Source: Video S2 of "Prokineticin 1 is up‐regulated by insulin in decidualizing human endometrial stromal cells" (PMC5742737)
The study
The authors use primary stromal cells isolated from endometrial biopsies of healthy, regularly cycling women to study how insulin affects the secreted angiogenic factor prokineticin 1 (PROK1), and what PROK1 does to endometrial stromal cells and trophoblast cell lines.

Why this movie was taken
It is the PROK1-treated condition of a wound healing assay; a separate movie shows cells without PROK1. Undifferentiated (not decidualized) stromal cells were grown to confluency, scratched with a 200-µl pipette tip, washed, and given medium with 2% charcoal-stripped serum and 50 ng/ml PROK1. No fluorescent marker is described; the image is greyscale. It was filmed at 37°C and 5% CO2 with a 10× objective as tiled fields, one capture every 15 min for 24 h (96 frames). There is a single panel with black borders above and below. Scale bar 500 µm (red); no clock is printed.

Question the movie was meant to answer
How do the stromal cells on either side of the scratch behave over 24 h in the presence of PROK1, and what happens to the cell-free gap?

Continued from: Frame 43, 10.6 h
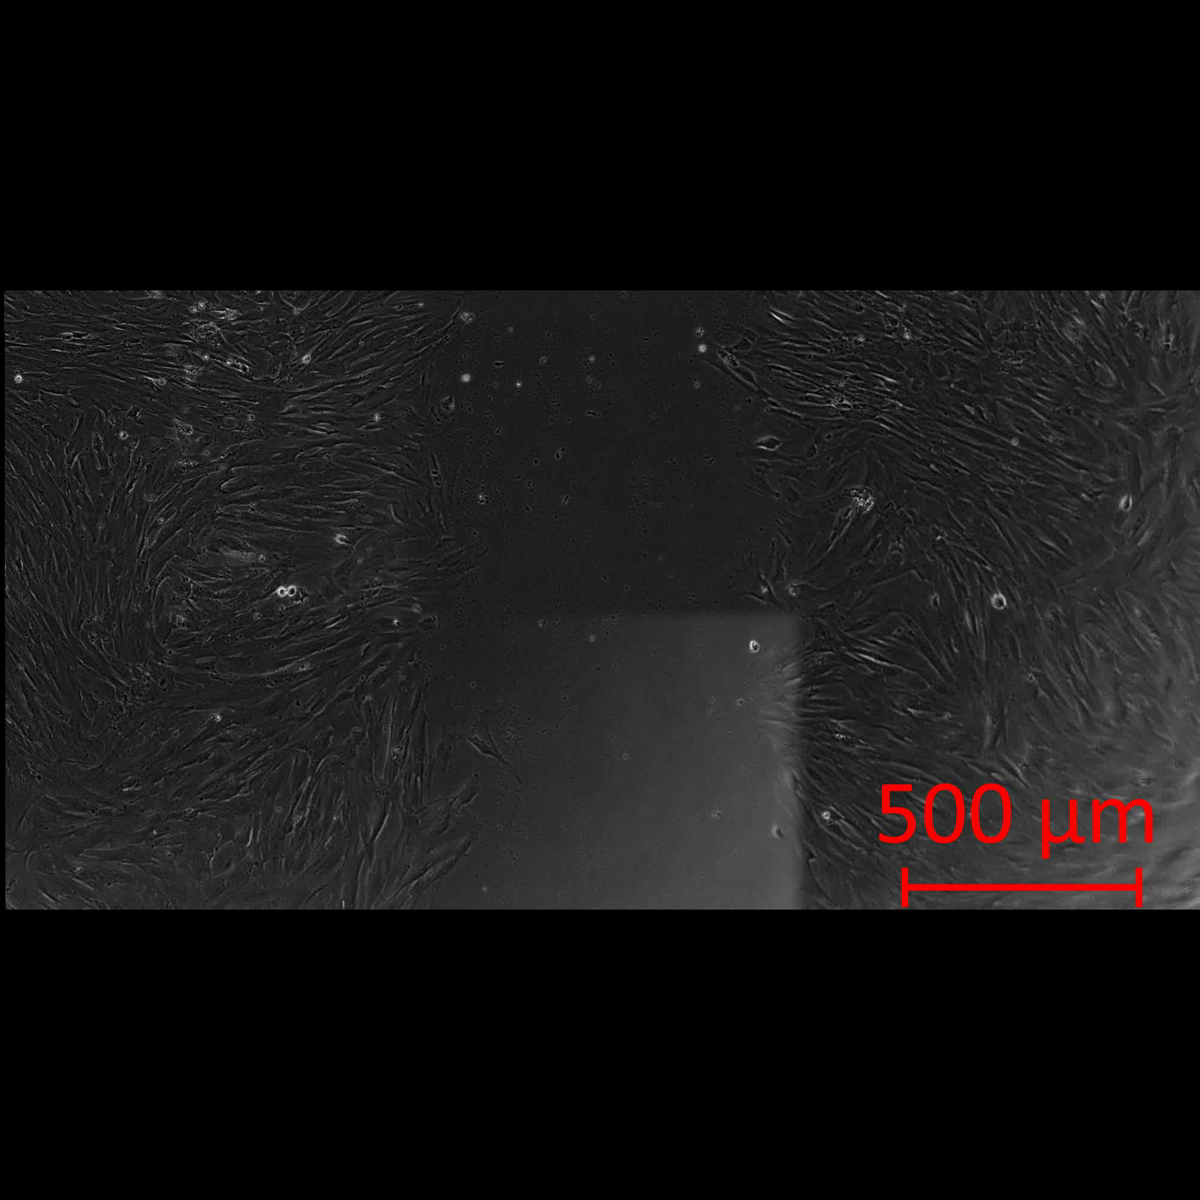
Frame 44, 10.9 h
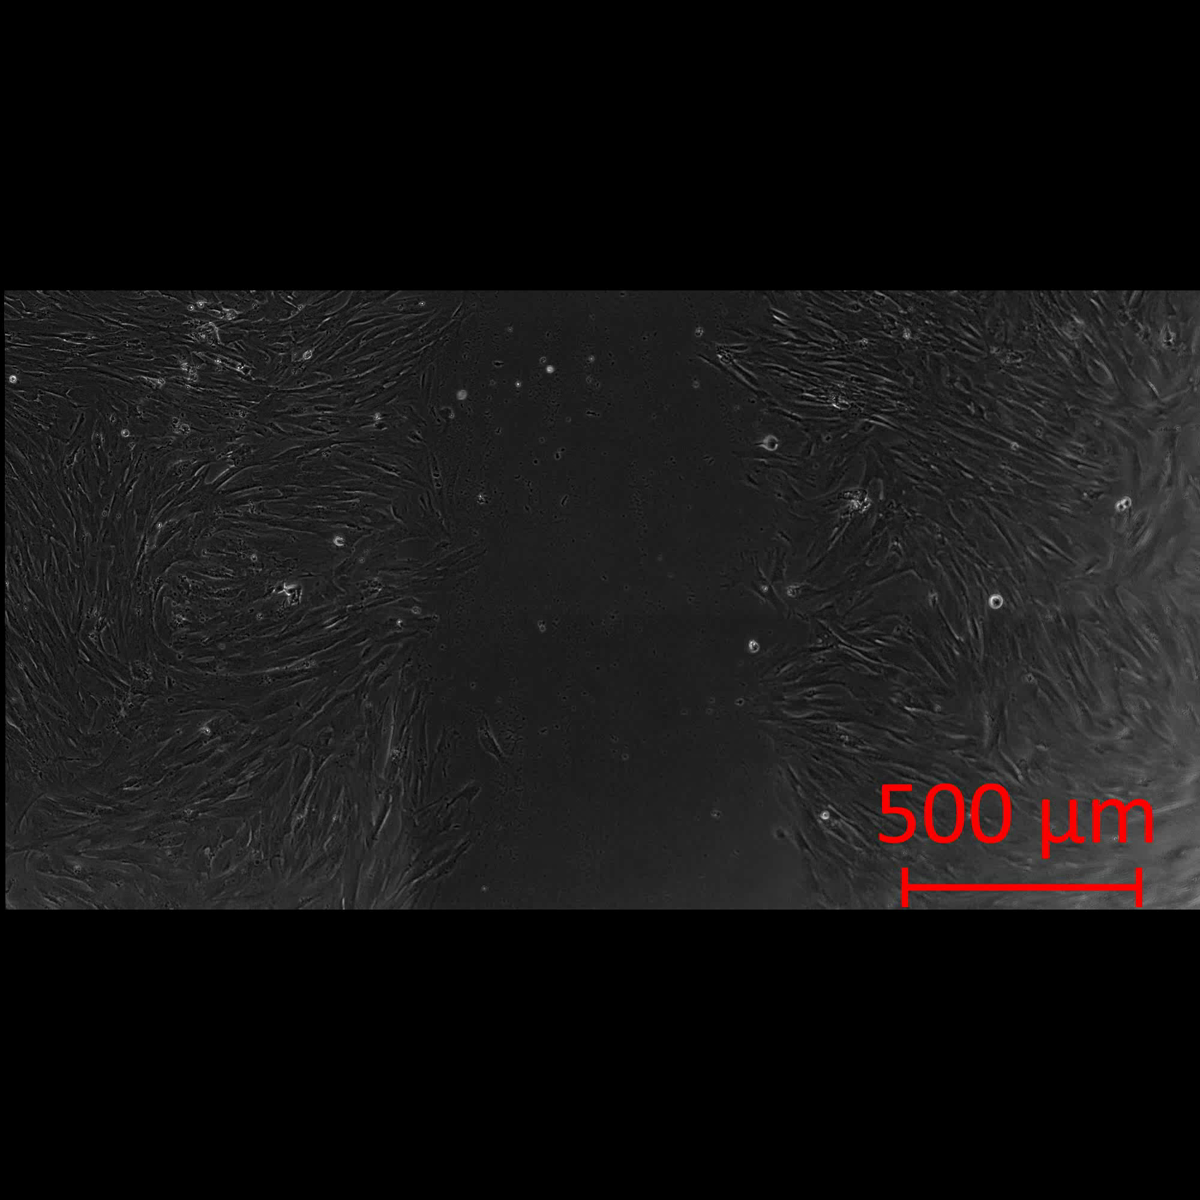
The stromal cells combine slow, individual crawling with continued division. The border bundles gain nothing measurable, leaving the lane about 600 µm wide above and nearer 700 µm below. The lone spindle cell ahead of the lower undamaged border has lost most of its long process into the free space and become shorter and broader, while its body moves about 10 µm at most. It is probably re-polarising: protrusions with weak adhesions are pulled back by myosin before another is tried, so a long process need not mean steady advance.

At the upper damaged margin, the broad, bright-rimmed edge cell is now a compact sphere, favouring mitotic rounding over simple retraction. The sphere further back stays round, which metaphase allows, and a bright oval cell near the far edge looks two-lobed, perhaps in cytokinesis. Deep on the opposite side, the equal pair has become an irregular, bubbly cluster; daughters can bleb while re-spreading, but death would look similar. The spines of cells along the lower damaged border were previously masked by illumination, so they are not new growth.

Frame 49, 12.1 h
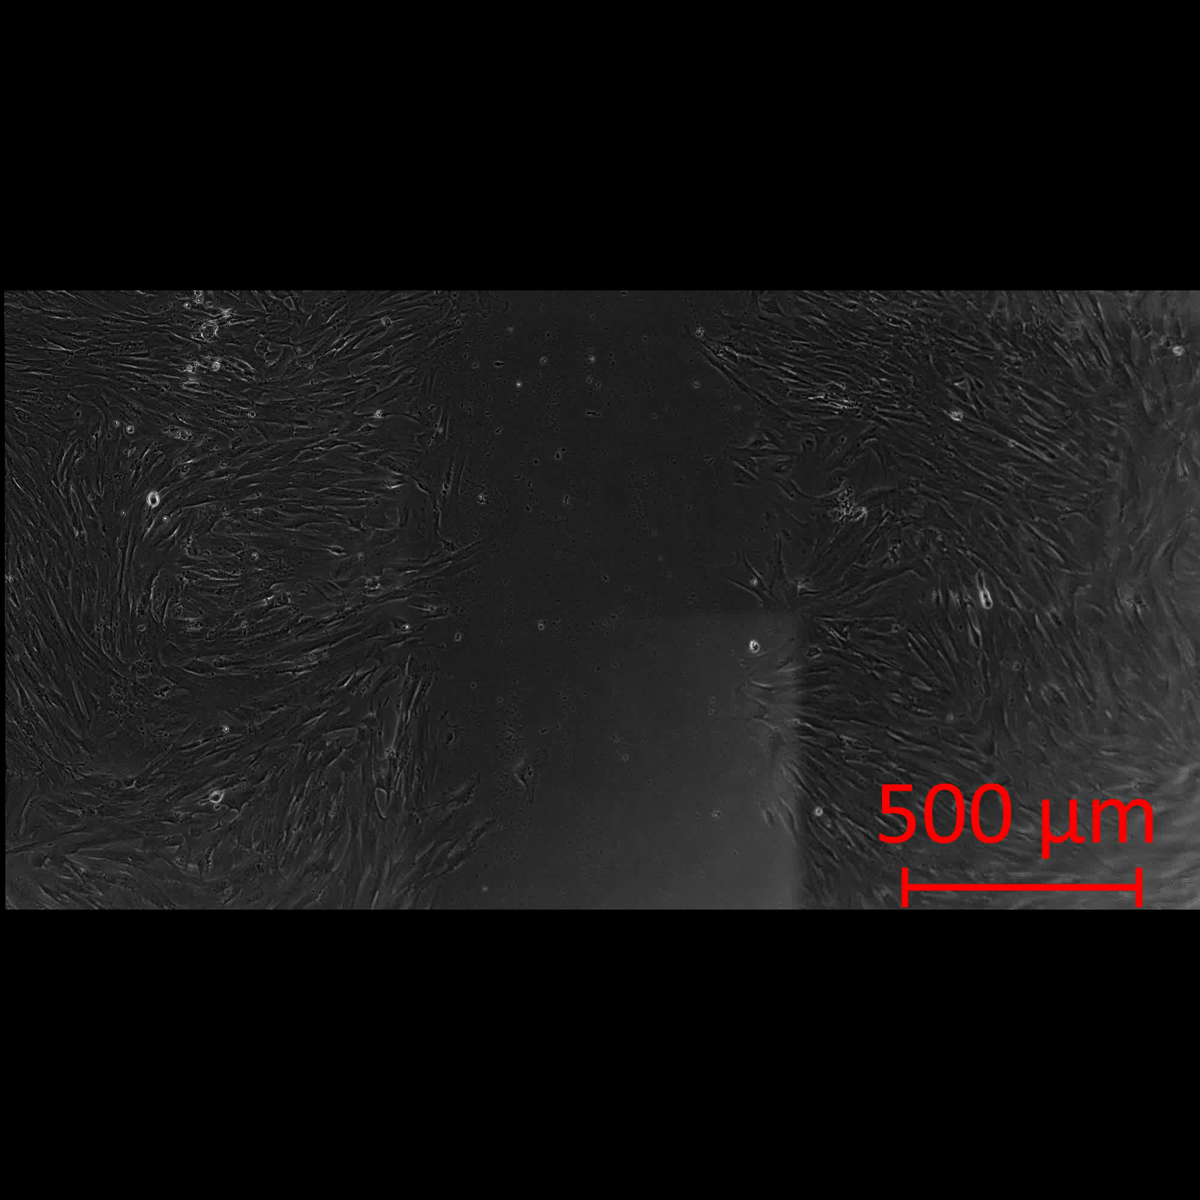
The stromal cells are completing several divisions while the wound edge creeps forward. Behind the damaged margin, the bright sphere stays round until 11.1 h, becomes two-lobed by 11.4 h, then resolves by 12.1 h into two elongated bodies side by side: cytokinesis, then daughters rebuilding adhesions. The sphere at that margin has flattened by 11.6 h and slender cells occupy its place, so it probably divided too, returning cells to the front. Further back, another oval cell pairs at 11.9 h and flattens. Deep on the opposite side, the bubbly cluster has largely flattened, favouring re-spreading daughters over death.

The lone cell ahead of the lower undamaged border shortens to a compact, bright body at 11.4 h, then re-extends, ending roughly 90 µm away, partly down the lane. Rear release with few neighbours holding it could explain this burst. The borders gain at most about 20–40 µm locally, with fanned processes at the damaged margin. The bright round body beside them stays unspread, so it is probably not migrating.

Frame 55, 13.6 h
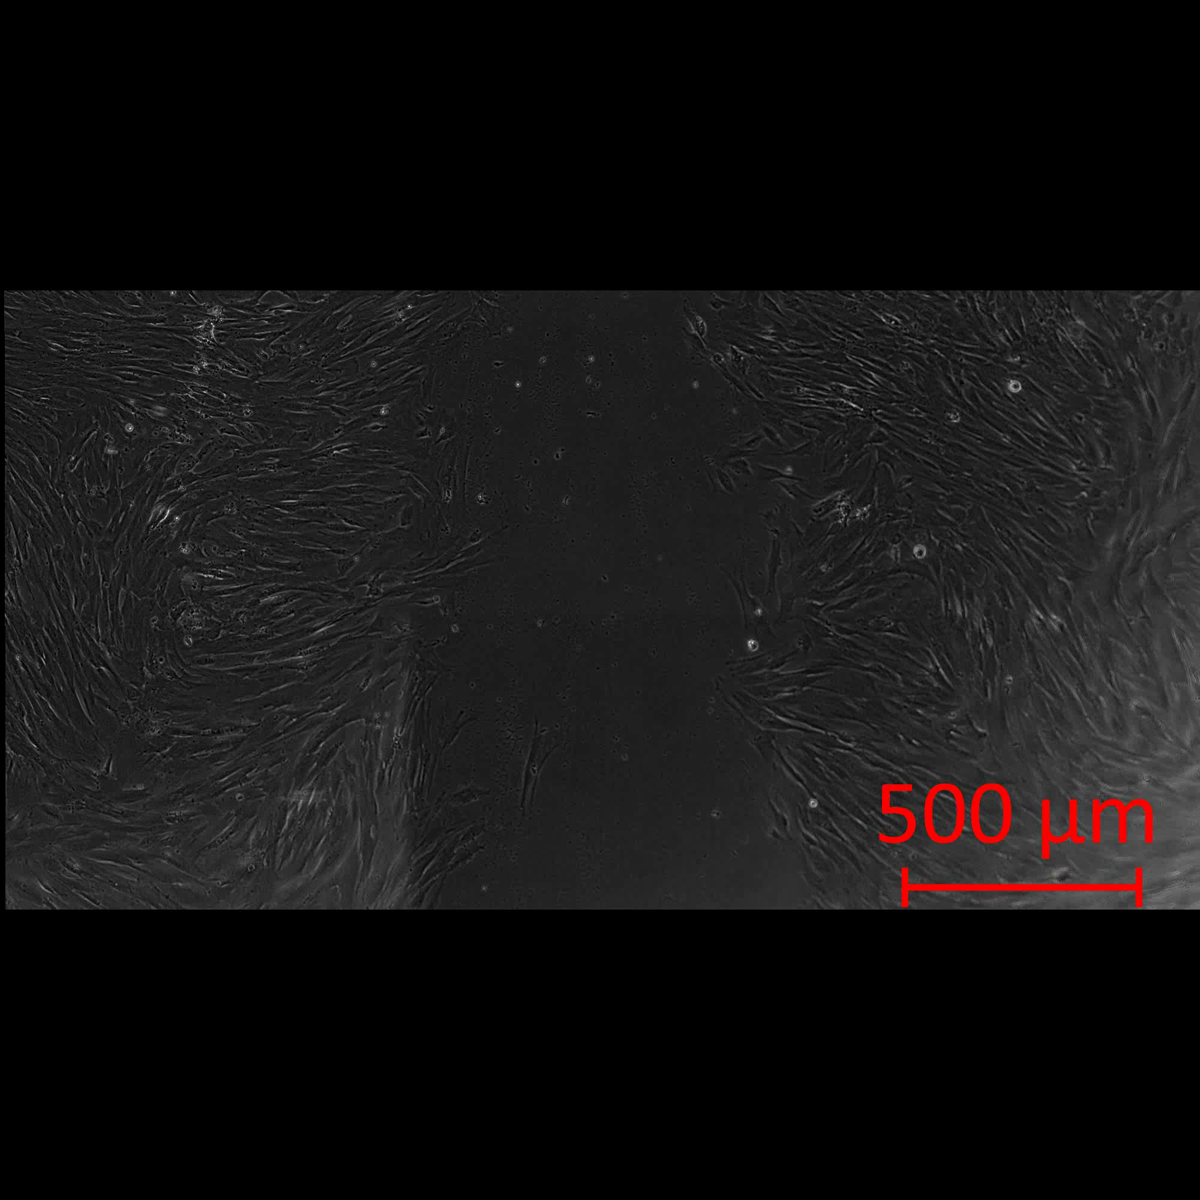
The stromal cells keep crawling in strands, and direction now matters as much as motility. Beside the bright round body at the damaged margin, fanned border cells draw together into a wedge whose tip gains roughly 40 µm, mostly by 12.9 h, and then stalls. Leading cells that share contacts and contractile tension would probably converge like this. Just above, an edge cell reorients along the border and slides about 60 µm down it, carrying a small bright body, so it moves without closing the gap. The lone cell stretches into a spindle nearly 200 µm long, parallel to the lane, while its body hardly moves: protrusion and adhesion without net travel. The lane is now about 450 µm wide near the top, roughly 500 µm at the midway strand and 600–690 µm elsewhere.

Division continues behind both edges. Two round cells on the undamaged side flatten, the lower one after splitting into two equal spheres at 12.4 h, and the paired daughters opposite separate and spread. Two new spheres behind the damaged margin at 13.6 h are probably rounding for mitosis, though neither shows daughters yet.

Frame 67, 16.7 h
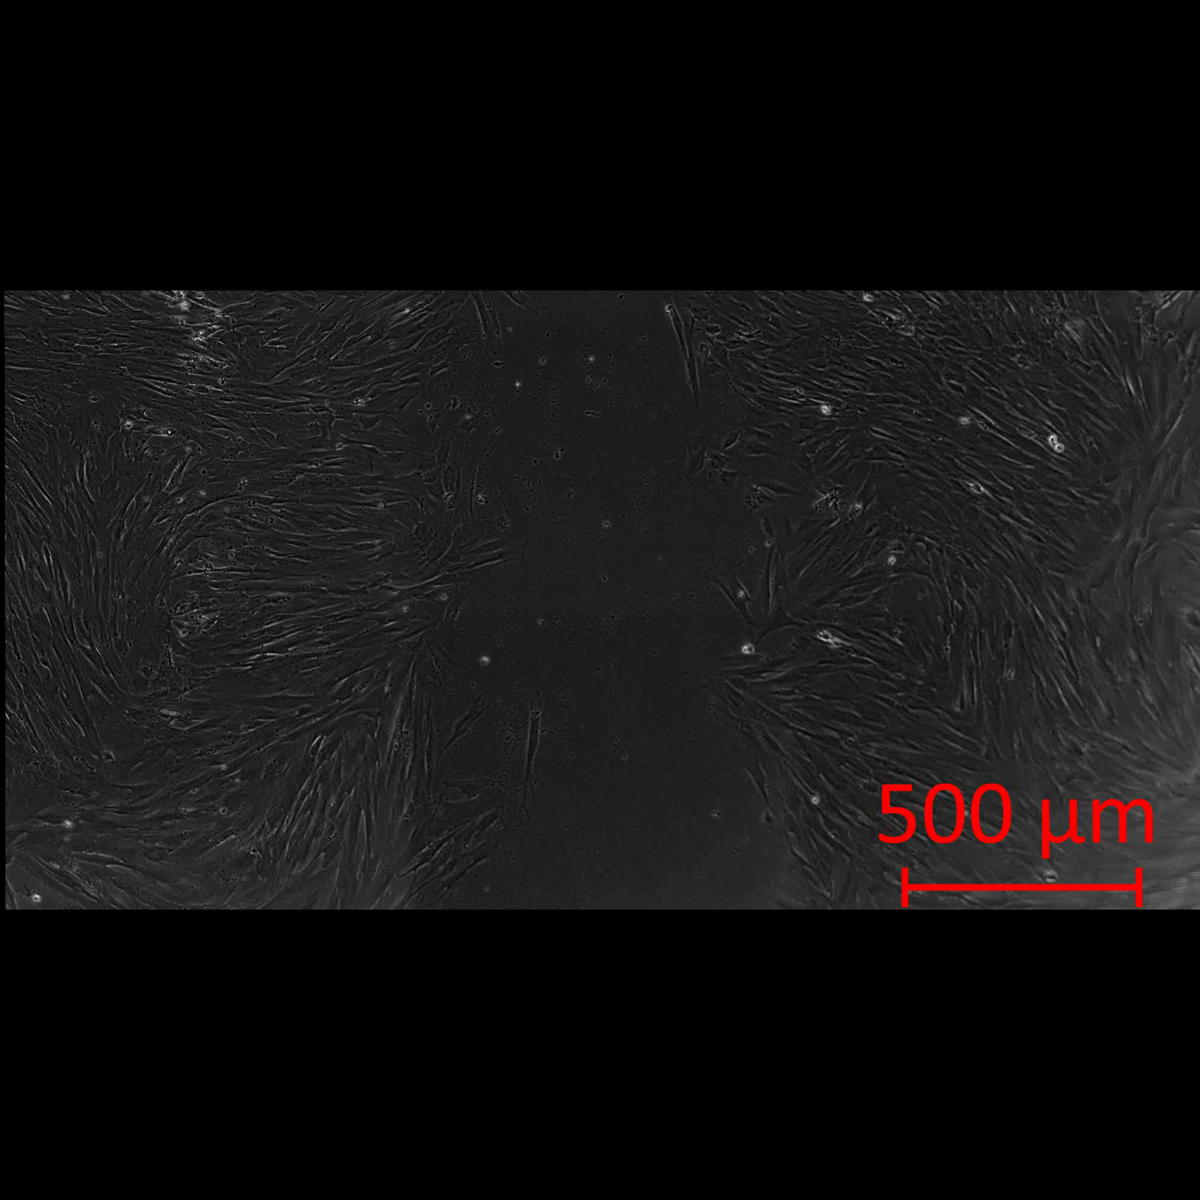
The stromal cells continue to narrow the gap strand by strand while their numbers grow. The strand midway along the undamaged border advances roughly 45 µm, about 15 µm per hour, and cells on the upper damaged margin gain about as much. The lane is now roughly 450 µm across on average above and midway, but still about 550–650 µm lower down. Some front cells near the top of both borders lie parallel to the edge, so part of their motility goes along the gap rather than across it. The wedge tip remains stalled. The lone spindle lies lengthwise in the lane and shifts along it with little sideways travel; a broad fan at one end by 15.2 h narrows again, as one cell trying different protrusions would do.

Of the two spheres from 13.6 h, the lower splits into two equal lobes by 13.9 h and flattens from 14.1 h, so it has divided; the upper stays round until 14.7 h and then loses its round form, without resolved daughters. A low cell near the undamaged border pairs by 14.7 h and flattens by 15.2 h, and a sphere deep behind the opposite edge pairs by 16.7 h. Division therefore replenishes the bundles, but crawling produces the visible advance. A round body appearing suddenly in the lane is probably loose.

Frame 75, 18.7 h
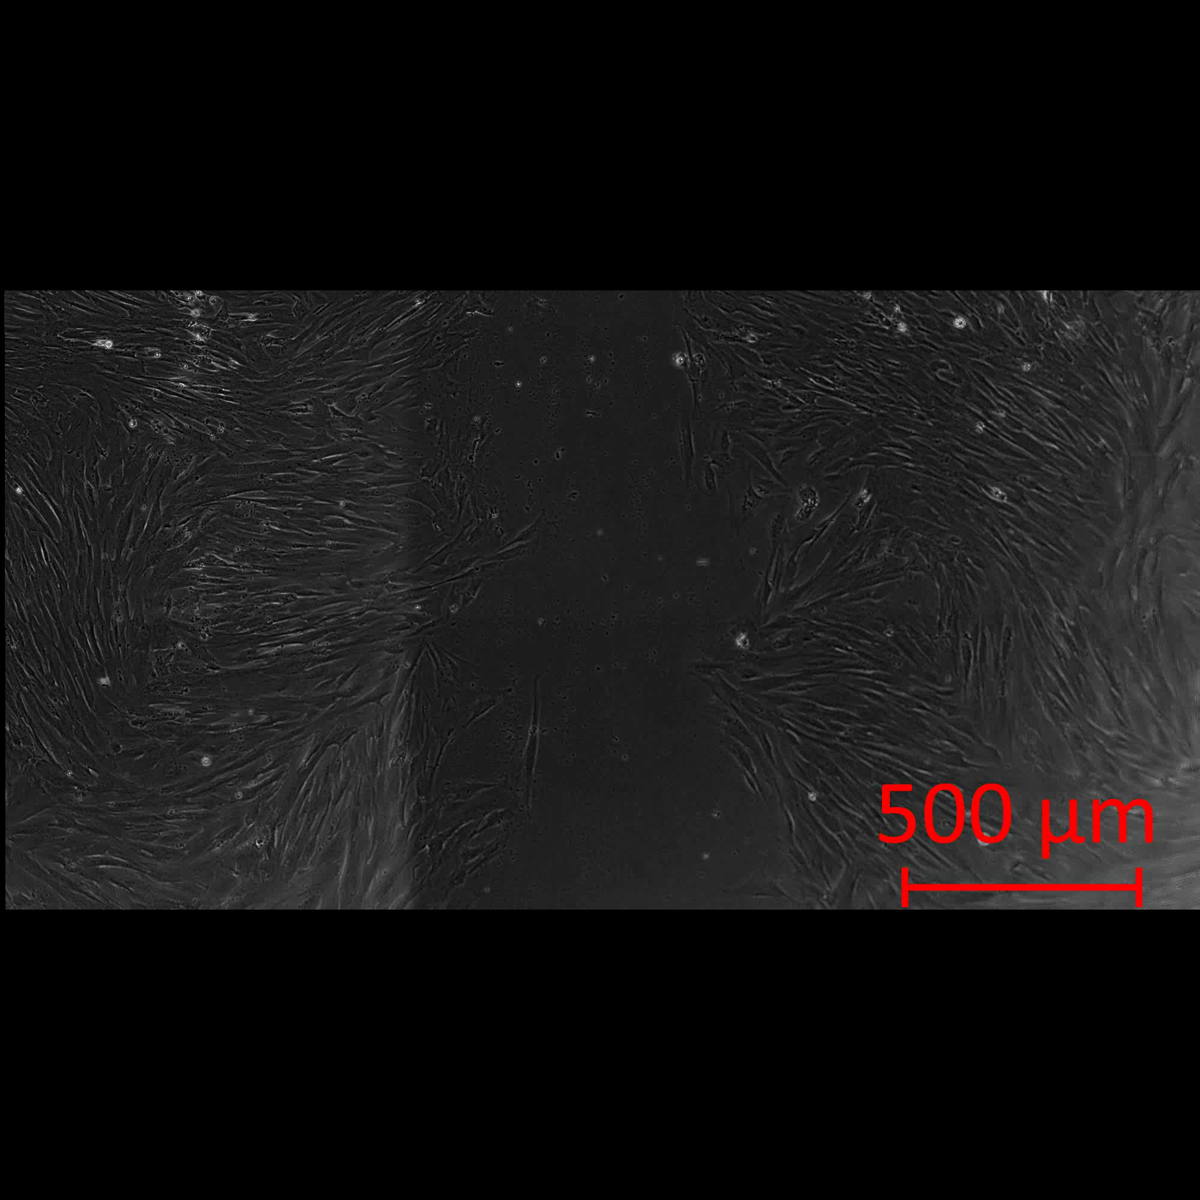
The stromal cells keep closing the gap strand by strand, and the wedge at the damaged margin, which had stalled, is moving again. Its tip sends thin processes roughly 40–50 µm into the lane, probably because new adhesions at the leading cells now hold. Just above, the edge cell that carries the small bright body contracts into a compact shape by 18.4 h and, by 18.7 h, has drawn that body down against the larger round one at the wedge. The strand midway along the undamaged border extends by about 40 µm, near 20 µm per hour, leaving the lane at roughly 410–500 µm above and midway but still near 600 µm lower down. The lone spindle lengthens along the lane to about 300 µm but gains little sideways.

Division continues behind both edges. The deep pair from 16.7 h flattens by 17.4 h. On the undamaged side, a cell is round at 17.4 h, two-lobed by 17.7 h and no longer rounded by 18.4 h, the brisk course of mitosis. At the upper damaged edge, a spindle cell lying along the border abruptly gathers into a compact ball by 18.7 h, about 80 µm down the border, with the bright body attached to its upper end. Sudden release of that end and elastic recoil would do this; mitotic rounding is less likely because the cell did not first shorten in place. The round body that had appeared in the lane at 16.7 h moves and is gone by 17.4 h, so it was loose. Deeper bundles keep their alignment.

